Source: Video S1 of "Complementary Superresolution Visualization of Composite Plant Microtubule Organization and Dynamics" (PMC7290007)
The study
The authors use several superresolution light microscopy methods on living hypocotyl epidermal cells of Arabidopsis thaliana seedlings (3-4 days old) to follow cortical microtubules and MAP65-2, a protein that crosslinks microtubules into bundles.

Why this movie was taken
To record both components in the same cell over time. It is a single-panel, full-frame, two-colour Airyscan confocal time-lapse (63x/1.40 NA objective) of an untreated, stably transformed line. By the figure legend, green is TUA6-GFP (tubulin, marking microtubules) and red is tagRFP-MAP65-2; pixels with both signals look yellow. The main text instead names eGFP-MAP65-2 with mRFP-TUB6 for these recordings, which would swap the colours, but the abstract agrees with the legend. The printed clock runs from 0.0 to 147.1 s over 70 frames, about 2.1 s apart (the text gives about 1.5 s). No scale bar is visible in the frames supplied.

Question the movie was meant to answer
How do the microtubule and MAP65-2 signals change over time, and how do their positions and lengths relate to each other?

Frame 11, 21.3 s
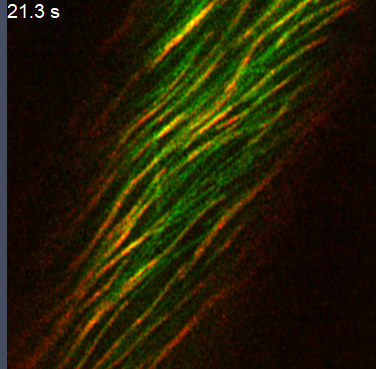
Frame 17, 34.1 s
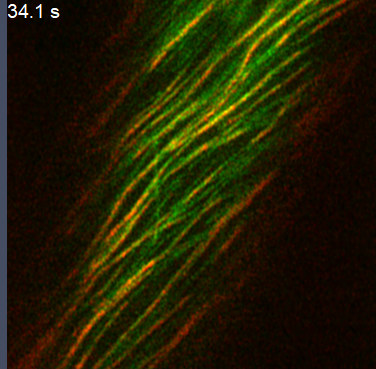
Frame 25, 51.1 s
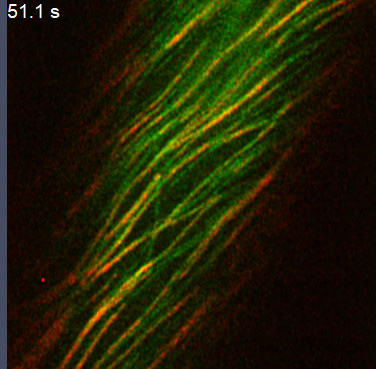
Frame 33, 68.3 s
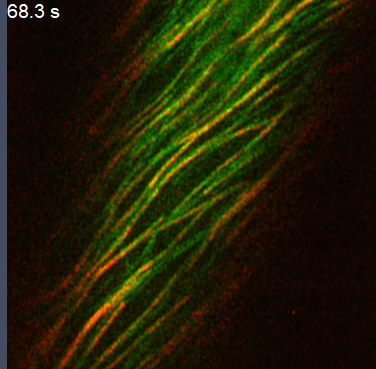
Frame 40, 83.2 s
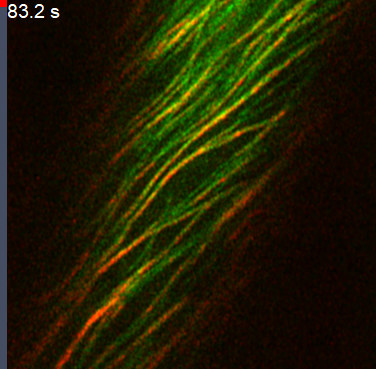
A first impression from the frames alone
The steep microtubule loses its upper part just as another strand arrives at its upper end. Seen: the first steep, MAP65-2-poor strand hangs from almost exactly the blunt tip of a decorated bundle. Between about 51 and 60 s a strand grows down from the straight bundle into that same spot. The steep strand's whole upper part disappears at about 55-58 s, while its lower part stays. The notes describe both events but do not link them. Known: katanin severs microtubules at crossovers and releases daughters from branch nucleation sites in Arabidopsis. Inference: the arriving microtubule may have made a crossover that triggered severing or release, so bundle rerouting would also clear a discordant branch. One event cannot separate this from coincidence.

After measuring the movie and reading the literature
Steep microtubule breaks at a lower crossing
In one event, a thin steep microtubule in a plant cell lost its upper part within a few seconds while the part below a crossing stayed, which looks more like ordinary cutting at that crossing than an effect of the strand arriving near its top.

The mechanism cannot be tested here: katanin is unlabelled, there is no mutant and no z-stack, and the event occurs once, in 1 of 2 steep strands of one cell.

What is seen is clear. A thin, nearly MAP65-2-free microtubule appears beside a decorated bundle at about frame 11, grows steeply downward, passes an oblique bundle at about frame 17 and nears the next by frames 19-21. Its free upper span holds at a contrast of 35.7 +/- 6.4 to frame 27, falls to 4 in frame 28 and never returns, while the part below the oblique bundle stays. A global step resembling refocusing comes one frame earlier. The strand survives it, so refocusing alone is unlikely, but local detachment is not excluded.

The proposed link to the arriving strand does not hold up well. Fresh tubulin does fill the nearby cleft in frames 24-26, shortly before the loss, which favours it. But tubulin bordered the steep strand from about frame 16, the MAP65-2 front reaches it only in about frames 29-31, and the surviving end lies at the lower crossover, 35-44 px from the arrival. A cut at the top should have spared the upper span, the very part that vanished.

The ordinary reading fits better. A cut at the lower crossover leaves the upper piece with a fast-shrinking plus end and the lower piece with a slow minus end. The middle of the span is gone by frame 28 and the strip nearest the top only by frame 30. The rate, about 18 um/min on an inferred scale, matches published plus-end shrinkage of 18.7 um/min and not the minus-end 1.39. Against this, the strip just above the crossover is low in frame 27 but no lower in frame 28, and was low in frame 25, so a base-first order is not shown. Catastrophe of a separate overlapping microtubule would look the same. The second steep strand persisted in 29 of 29 frames (42-70), so neither crossings nor neighbouring bundles regularly remove such strands within a minute.

This sequence is known: PMC8211667 reports rapid plus-end and delayed slow minus-end loss after severing at crossovers with labelled katanin, and PMC10095862 reviews it. The source paper mentions crossover severing as background; Figure 7 and the co-localization figures do not show this event. My estimates are crossover severing 50%, overlapping catastrophe 22%, out-of-plane loss 15%, spontaneous release 7% and arrival-triggered loss 6%.

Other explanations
(a) Two overlapping microtubules; the upper undergoes ordinary catastrophe, the lower stays: about 22%. For: the bright crossing hides any gap, and the same fast upward shrinkage would be seen. Against: apparently continuous downward growth through the crossing. 
(b) Focus change or detachment out of plane: about 15%. For: a global step one frame earlier and a single focal plane. Against: the strand survives the step (24 to 32), neighbours stay and it does not return by frame 70. 
(c) Spontaneous release at a branch site on top: about 7%. Against: minus ends shrink slowly, and the top strip is among the last to go. 
(d) Arrival-triggered severing or release at the top (first reader): about 6%. For: fresh tubulin fills the cleft in frames 24-26, 2-4 frames before the loss; the top strip is slightly dim in frame 27 (18 against 25 +/- 6). Against: green bordered the strand from about frame 16; the MAP65-2 front comes after the loss; the surviving end is about 35-44 px (roughly 1.6-2 um) from the arrival; a cut at the top would leave the upper span as part of the surviving lower piece, yet it is the part that vanishes.

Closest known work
Nearest: PMC8211667 (opened, passages). With labelled katanin in Arabidopsis, after severing at crossovers the new plus end shrinks rapidly and the minus end slowly, 5.4 +/- 5.6 s later (25 events). Same: one side of a crossover lost fast, the other kept. Differs: katanin seen, many events. Branch-site release there shows slow minus-end shortening. 
PMC10095862 (opened, passages; review): crossing microtubules are cut preferentially and lagging halves mostly depolymerize. 
PMC5443160 (opened, passages): crossover severing absent in ktn1-2; end rates used here. 
PMC4715342 (opened, passages): encounter-based catastrophe, relevant to rival (a). 
Wightman and Turner 2007, Zhang et al. 2013, Lindeboom et al. 2013: primary sources as cited there, not opened. 
Left as new: nothing that this single event establishes.

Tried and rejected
Drift: at most 0.3 px per frame. Repeated or spliced frames: none seen, but three refocus-like steps. Bleaching: gradual, cannot give an all-or-none loss. Sideways displacement: averaged straightened profile shows no relocated ridge within 12 px in frames 29-33. Link above the decorated tip: too noisy to time. Tubulin tip of the arriving strand: not cleanly trackable because bundles overlap and a focus step falls at 26/27. Base-first order, which I had relied on: re-tested and weakened. The end of the print of a check was cut off and re-measured in checks.

